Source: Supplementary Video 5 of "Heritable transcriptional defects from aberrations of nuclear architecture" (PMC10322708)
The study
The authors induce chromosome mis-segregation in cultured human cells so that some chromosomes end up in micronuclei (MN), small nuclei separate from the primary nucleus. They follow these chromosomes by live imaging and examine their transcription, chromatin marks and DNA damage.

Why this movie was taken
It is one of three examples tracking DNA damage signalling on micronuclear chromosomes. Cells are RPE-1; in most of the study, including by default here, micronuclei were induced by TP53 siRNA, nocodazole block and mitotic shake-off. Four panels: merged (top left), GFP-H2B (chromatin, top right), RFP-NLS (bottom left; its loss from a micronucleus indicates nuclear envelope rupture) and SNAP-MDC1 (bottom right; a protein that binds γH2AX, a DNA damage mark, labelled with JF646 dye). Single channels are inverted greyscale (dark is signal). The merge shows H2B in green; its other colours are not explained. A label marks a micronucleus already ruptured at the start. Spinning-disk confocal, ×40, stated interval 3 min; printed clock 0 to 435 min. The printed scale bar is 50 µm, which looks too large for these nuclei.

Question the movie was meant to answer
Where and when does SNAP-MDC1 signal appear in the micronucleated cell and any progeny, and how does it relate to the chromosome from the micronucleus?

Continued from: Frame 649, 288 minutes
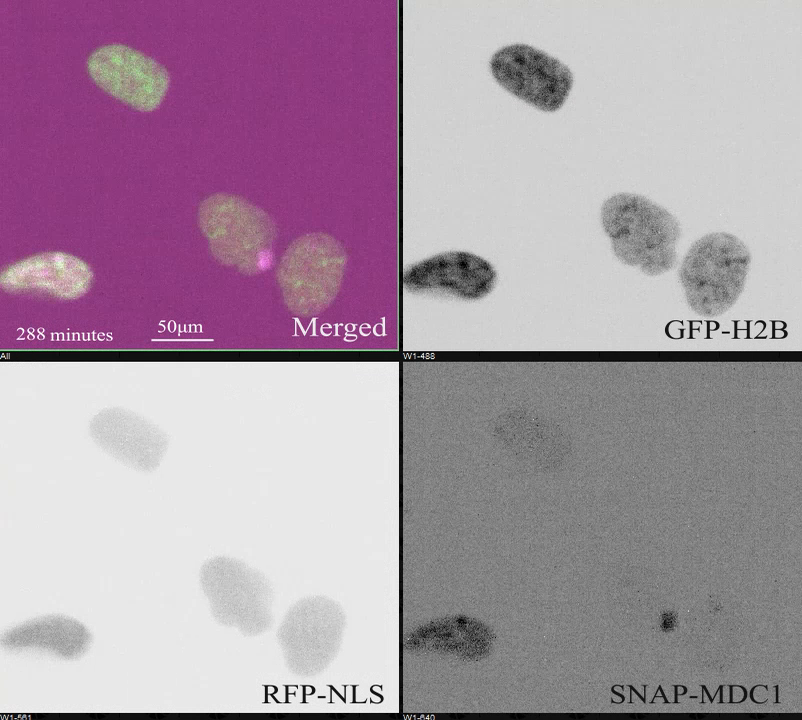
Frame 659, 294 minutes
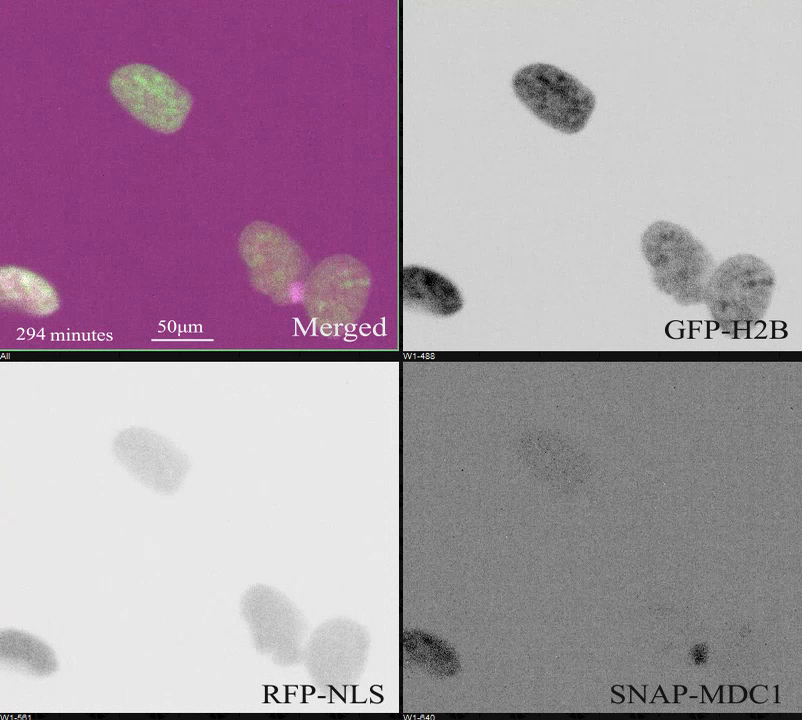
The two daughters stay in early interphase, and their nuclei come together until the lobe carrying the former micronuclear chromosome touches or slightly overlaps the sister nucleus in projection. The marked nucleus narrows toward this contact, probably under cytoskeletal load. A furrow had parted their cytoplasm at mitotic exit, so these are probably neighbouring cells pressing together or overlapping, although a remaining bridge cannot be excluded without a membrane marker. Other nuclei, including the long-standing neighbour, also shift partly in the same direction, so field drift contributes to the overall motion; the closing gap itself is real relative movement.

MDC1 remains compact at the lobe's edge, now at the interface. Because it arrived there with the lobe, contact does not suggest transfer to the sister, whose faint speck still moves separately with its own nucleus. H2B pales transiently in several nuclei, probably from focus, whereas the MDC1 focus persists throughout and RFP-NLS continues into the lobe: the damage domain is still not visibly resolving inside an import-competent nucleus.

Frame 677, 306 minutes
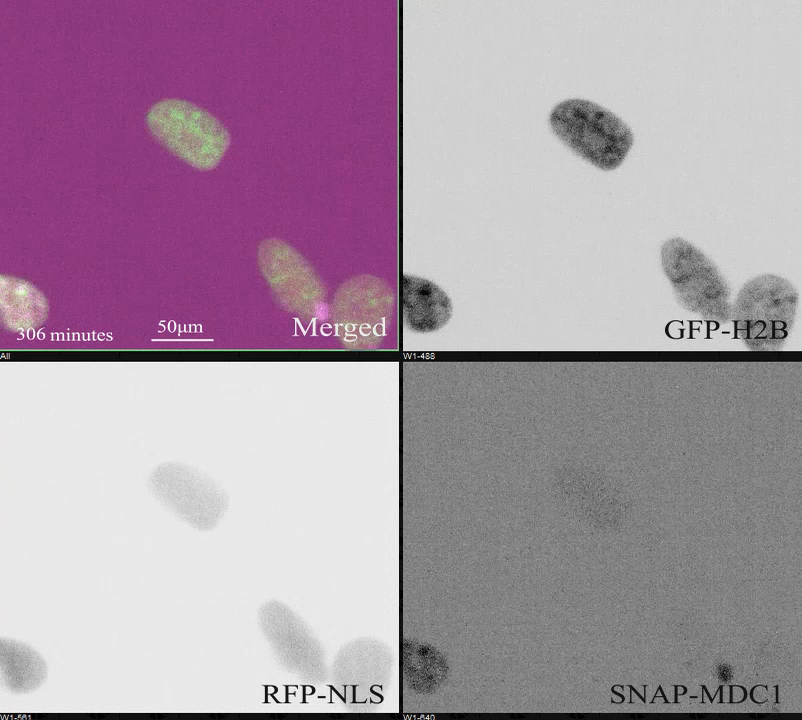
The marked daughter's nucleus becomes slimmer and smoother as early interphase continues, and the lobe holding the former micronuclear chromosome now forms its tapered end. The side notches have almost gone, with H2B and RFP-NLS running uninterrupted into the tip. This is the best support yet for structural reincorporation. Cytoskeletal tension on a migrating cell probably draws the nucleus out, although rotation could also hide a remaining notch.

MDC1 stays in one compact patch at that tip, beside the sister nucleus, without sustained fading about two hours after the sister chromosome sets were seen apart. A smooth outline therefore does not mean that damage signalling has ended. The patch moves with the tapering end, again arguing against transfer to the sister, whose own speck is now too faint to follow.

The strongly MDC1-positive neighbour is partly out of view, so its change of shape cannot be judged. One of its foci coincides with a dense H2B spot, a reminder that compact chromatin and MDC1 can also coincide in nuclei without a tracked micronucleus.

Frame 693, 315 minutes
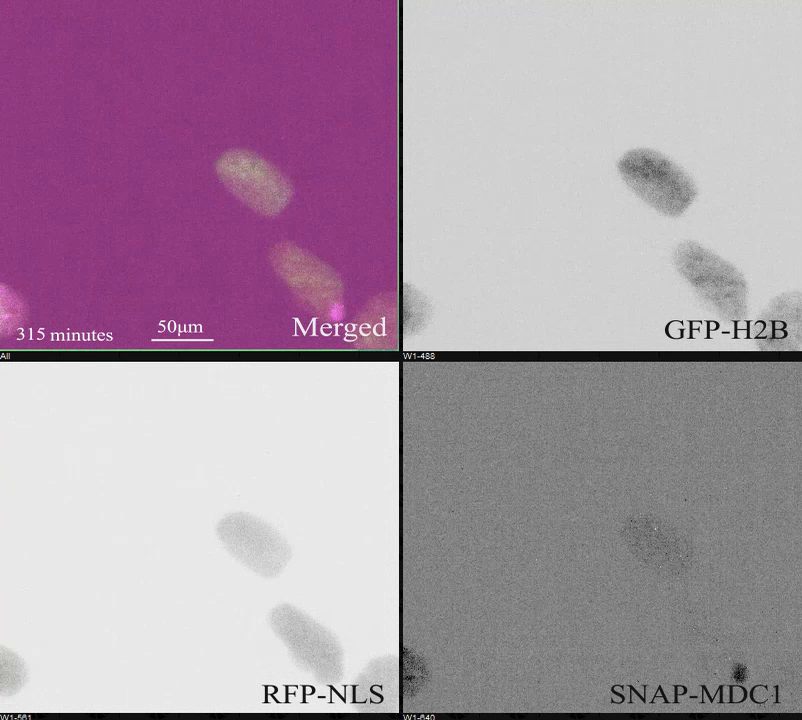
As the sister nucleus pulls slightly away, the damaged chromosome stays with the nucleus that inherited it. A narrow gap reopens between the daughters by 315 minutes, and the compact MDC1 focus remains at the lobe end of the marked nucleus, not at the sister's edge. This is firmer evidence against transfer than the earlier contact allowed. The separation also argues against fusion of the two nuclei, although whether their cytoplasms are still linked remains unknown.

The marked nucleus broadens toward the lobe and regains a shallow shoulder on one side, clearest at 312 minutes, so the smooth taper at 306 was partly a transient pose or a rotation that hid residual irregularity. RFP-NLS still runs into the lobe, so import continues and apparent reincorporation holds. MDC1 neither spreads nor steadily fades, even as H2B pales and recovers with focus, so the damage domain persists. Meanwhile a neighbouring nucleus with only diffuse MDC1 moves toward the marked daughter, probably by cell migration.

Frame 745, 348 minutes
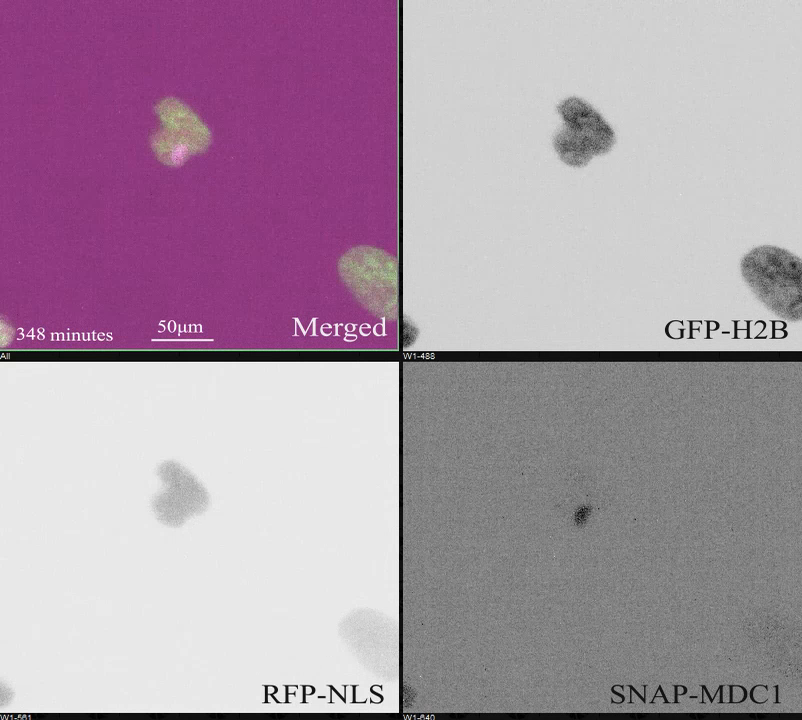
The former micronuclear chromosome stays marked while its nucleus is strongly remodelled. The neighbouring nucleus with diffuse MDC1 reaches the marked nucleus by 324 minutes, overlaps it in projection while sliding past, and is clear of it by 333. It gains no focus, so this encounter was probably two migrating cells crossing. The marked nucleus then shortens and, between 342 and 348 minutes, folds into a heart shape with a deep cleft on one side. Cytoskeletal forces probably indent it, as its irregular shape may make it easy to fold.

The cleft forms nearer the MDC1-free end, so the nucleus is not simply shedding the damaged lobe again. H2B and RFP-NLS span both halves, and the envelope shows no sign of rupture. MDC1 stays in one patch, now projected inside the nuclear outline and somewhat elongated at 348, which fits rotation or folding better than spreading. Its total signal is about a fifth lower at 348 than at 345, just as the fold forms, so a change of depth or angle is likelier than repair. The damage domain thus persists over 2.5 hours after the sister sets were seen apart. The sister has left view and can no longer be compared.

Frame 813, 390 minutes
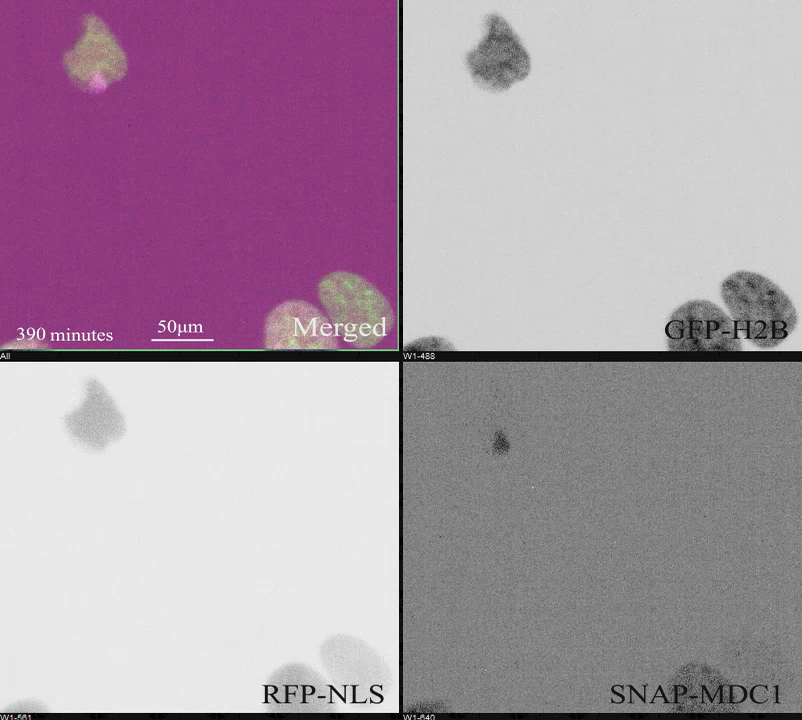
The marked daughter stays in interphase and partly undoes the deep fold in its nucleus, while the damage domain remains on the former micronuclear chromosome. By 363 minutes the cleft has become shallower, and from 369 the nucleus is teardrop-shaped, its MDC1-free lobe forming the narrow end above a shallow shoulder. The fold was therefore a mostly reversible deformation, not the start of fragmentation. The nucleus moves steadily away from its neighbours, so migration and its cytoskeletal forces probably reshape it; RFP-NLS is retained throughout, with no sign of rupture.

MDC1 sits at the broad end, opposite the tip, reaching the nuclear margin by 369 minutes. H2B is pale and blurred there, so the marked chromatin may be thin, loose or out of focus, but it does not visibly separate. At 387 and 390 the patch is paler at its centre, and at 387 it is drawn out, but its total signal falls by less than about a tenth; a change of angle explains this better than clearance. The damage signal has now lasted over three hours since the sister sets were seen apart.

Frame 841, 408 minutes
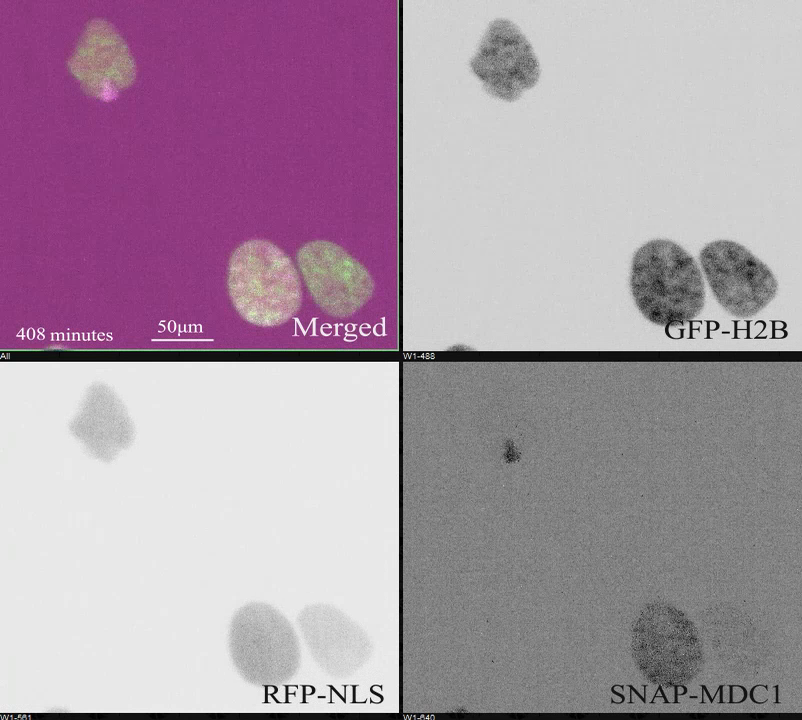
The marked daughter stays in interphase and its nucleus loses most of the narrow tip, becoming a blunter, kite-shaped oval by 408 minutes. The tip was thus another passing deformation, probably relaxing as cytoskeletal load changed or the nucleus rotated. RFP-NLS is retained throughout, reaching the margin at the marked end, so the envelope still appears intact.

MDC1 remains on the former micronuclear chromosome at that end as a single patch, usually longer than it is wide. Its total signal holds steady, so its paler look at 387 to 390 was not the start of clearance. H2B pales in every nucleus at 393, 399 and 405 without a matching change in MDC1 or RFP-NLS; this is a focus effect in the H2B channel and says nothing about the damage domain.

Two neighbouring nuclei move closer, one with strong, largely diffuse MDC1 and one with little; neither has a comparable patch. More than 3.5 hours after the sister sets were seen apart, damage signalling is still confined to one chromosomal region.

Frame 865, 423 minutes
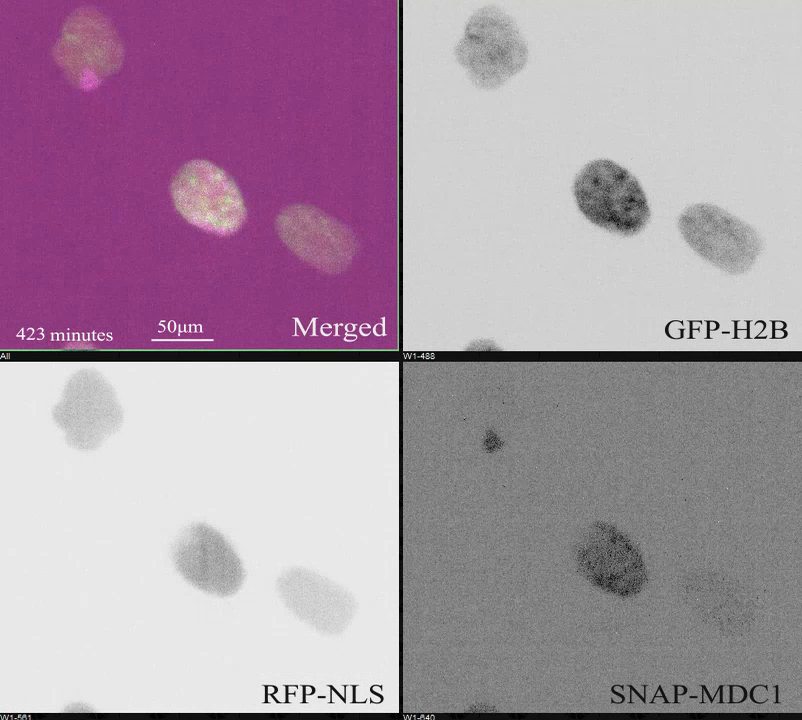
The marked daughter remains in interphase, and its damage domain persists as the nucleus returns to a lobed shape. Shallow notches are visible by 414 minutes on either side of the MDC1-positive end, so by 423 it forms a blunt lobe below a broader, rounded body. RFP-NLS and H2B continue into this lobe, so there is no sign of rupture or budding. The former micronuclear chromosome therefore probably still occupies a residual lobe that stretching or rotation hid earlier. MDC1 stays compact there, without sustained fading, nearly four hours after the sister sets were seen apart.

The strongly MDC1-positive neighbour moves slowly until 420 minutes, then shifts by more than half its length within 3 minutes, becoming smaller in outline. Cells nearby move much less, so field drift cannot explain this; adhesion release and recoil is a plausible cause. Its H2B stays dark while the other nuclei pale, probably because it changed height too. Its MDC1 remains largely diffuse.

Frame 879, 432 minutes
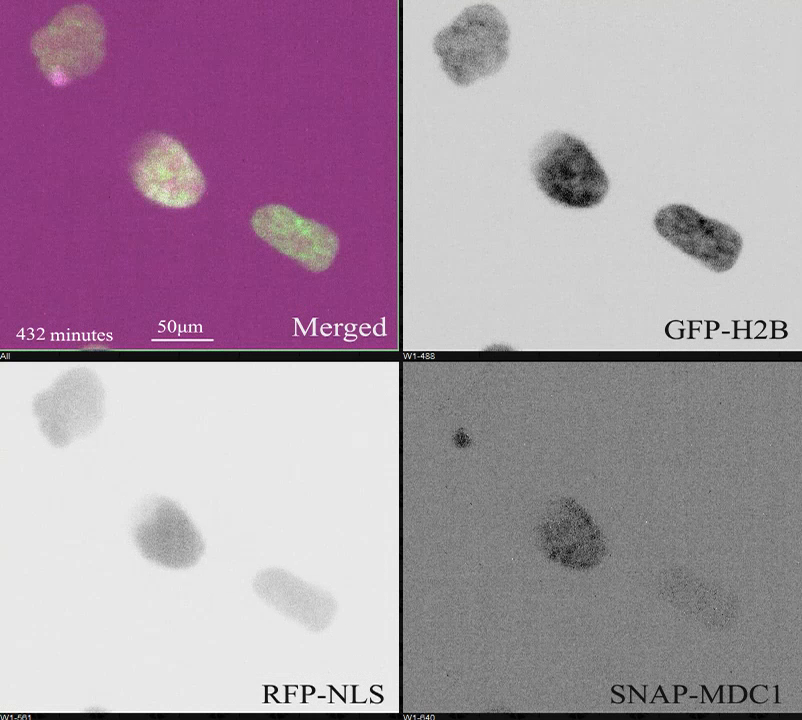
The marked daughter remains in interphase, and just over four hours after the sister sets were seen apart, the damage domain still has not cleared. MDC1 stays in one compact patch at the tip of the residual lobe. The lobe swings to one side as the nucleus turns, and a second notch deepens along the outline. H2B and RFP-NLS continue into the lobe, so the chromosome still appears to share an import-competent nucleus that remains misshapen, probably under shifting cytoskeletal load. The patch looks slightly smaller than at 423 minutes, but it is no weaker, which fits rotation better than repair.

The strongly MDC1-positive neighbour keeps moving the same way, more slowly than in its earlier jump. Its far end stays pale in RFP-NLS and MDC1 throughout, by 429 minutes with less than half the RFP-NLS of its near end. H2B there blurs at 426 and 432, when the other nuclei sharpen, and is crisp at 429, when they pale. Different planes thus capture the two ends, so this nucleus is probably tilted or raised, as partial detachment would allow; the RFP-NLS gradient need not mean rupture.

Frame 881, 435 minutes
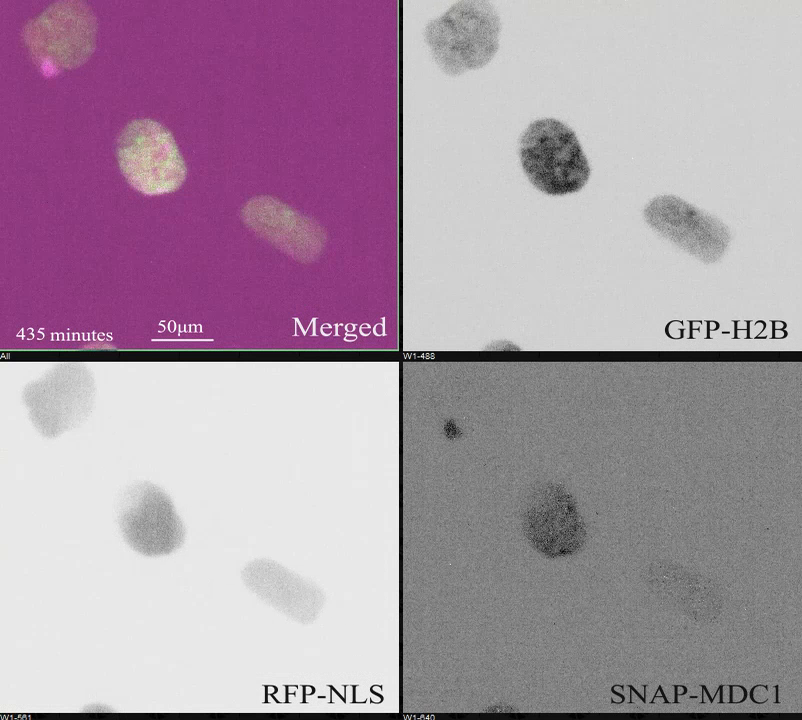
The marked daughter ends the movie in interphase with its damage domain unresolved, about four hours after the sister chromosome sets were seen apart. MDC1 stays compact at the lobe tip, and RFP-NLS continues into the lobe, so import persists. All nuclei shift together, which is mostly field drift; only the strongly MDC1-positive neighbour moves further the same way. Its far H2B end sharpens as the other nuclei pale, again fitting a tilted or raised nucleus.

Across the movie, the ruptured micronucleus showed no detectable MDC1 focus in interphase. The focus appeared on its chromosome at mitosis, went with that chromosome to one daughter and outlasted its apparent reincorporation. The micronucleus therefore probably left a lasting γH2AX-MDC1 domain that regaining a nuclear environment did not quickly erase. Whether damage preceded mitosis or arose during it stays open, and persistent MDC1 reports continued signalling, not necessarily unrepaired breaks.

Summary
This RPE-1 cell begins with an import-competent primary nucleus and a ruptured micronucleus containing H2B-positive chromatin but no detectable RFP-NLS. During interphase, the micronucleus shows no recovery of import and no MDC1 focus. By 150 minutes the primary chromatin has condensed inside a nucleus that still holds RFP-NLS. At 153 RFP-NLS spills into the cytoplasm as the envelope breaks down, and at 156 MDC1 marks the micronuclear chromosome, probably by binding γH2AX there. The focus weakens briefly around metaphase. The sister chromosome sets are apart by 189, and the marked chromosome goes with one. MDC1 is strong by 192, before RFP-NLS starts returning at 198; RFP-NLS fills both nuclei by 207, showing that import has resumed. The chromosome lies in a lobe that becomes broadly joined to the daughter nucleus by 267, although one continuous envelope is not resolved. As that nucleus moves, folds at 348 and relaxes, MDC1 stays in one patch until 435. Its total signal is about a fifth lower once the nucleus folds, then steady. Damage signalling therefore outlasts apparent reincorporation by hours.

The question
The movie answers this partly: clearly for place and sequence, not for cause. No MDC1 focus is detectable on the micronucleus before or during envelope breakdown (0 to 153 minutes). One appears on the labelled micronuclear chromosome at 156, halves at 174 to 177, recovers by 183 and is strong in one daughter from 192. It persists in that daughter's lobe (276, 348) to the end (435). The sister shows only a weak, brief patch at 192 to 198, then haze and a faint speck, and is out of view by 348. MDC1 thus follows the micronuclear chromosome. The movie cannot show whether damage preceded mitosis, whether breaks remain unrepaired, or how common this course is.

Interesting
First, MDC1 appears within about 3 minutes of primary envelope breakdown and strengthens in anaphase, before import resumes. Mitosis may give MDC1 access to existing γH2AX, with more binding at mitotic exit, or create new damage, as reported for chromosomes from intact micronuclei (PMC7347108). The sequence is well supported, its cause uncertain. Staining γH2AX in ruptured micronuclei before mitosis, and imaging MDC1 mutants that cannot bind it, would help.

Second, the micronuclear chromosome looks pale at mitosis and only one daughter inherits a lasting focus. It may be under-replicated and incompletely condensed, both chromatids may have missegregated, or its fragments may have stayed clustered: shattered micronuclear chromosomes are tethered by CIP2A-TOPBP1 and mostly go to one daughter (PMC10307639). Confidence is low, because focus affects H2B. EdU labelling before mitosis, chromosome-specific FISH in both daughters and CIP2A depletion could distinguish these.

Third, the MDC1-positive region remains in a recurring lobe, while the nucleus deforms without visible rupture. Late reincorporation may leave a locally abnormal lamina. The lobe's persistence is moderately certain, the cause speculative. Lamin and pore imaging, with actomyosin inhibition, could test whether the lamina or cytoskeletal load maintains it.

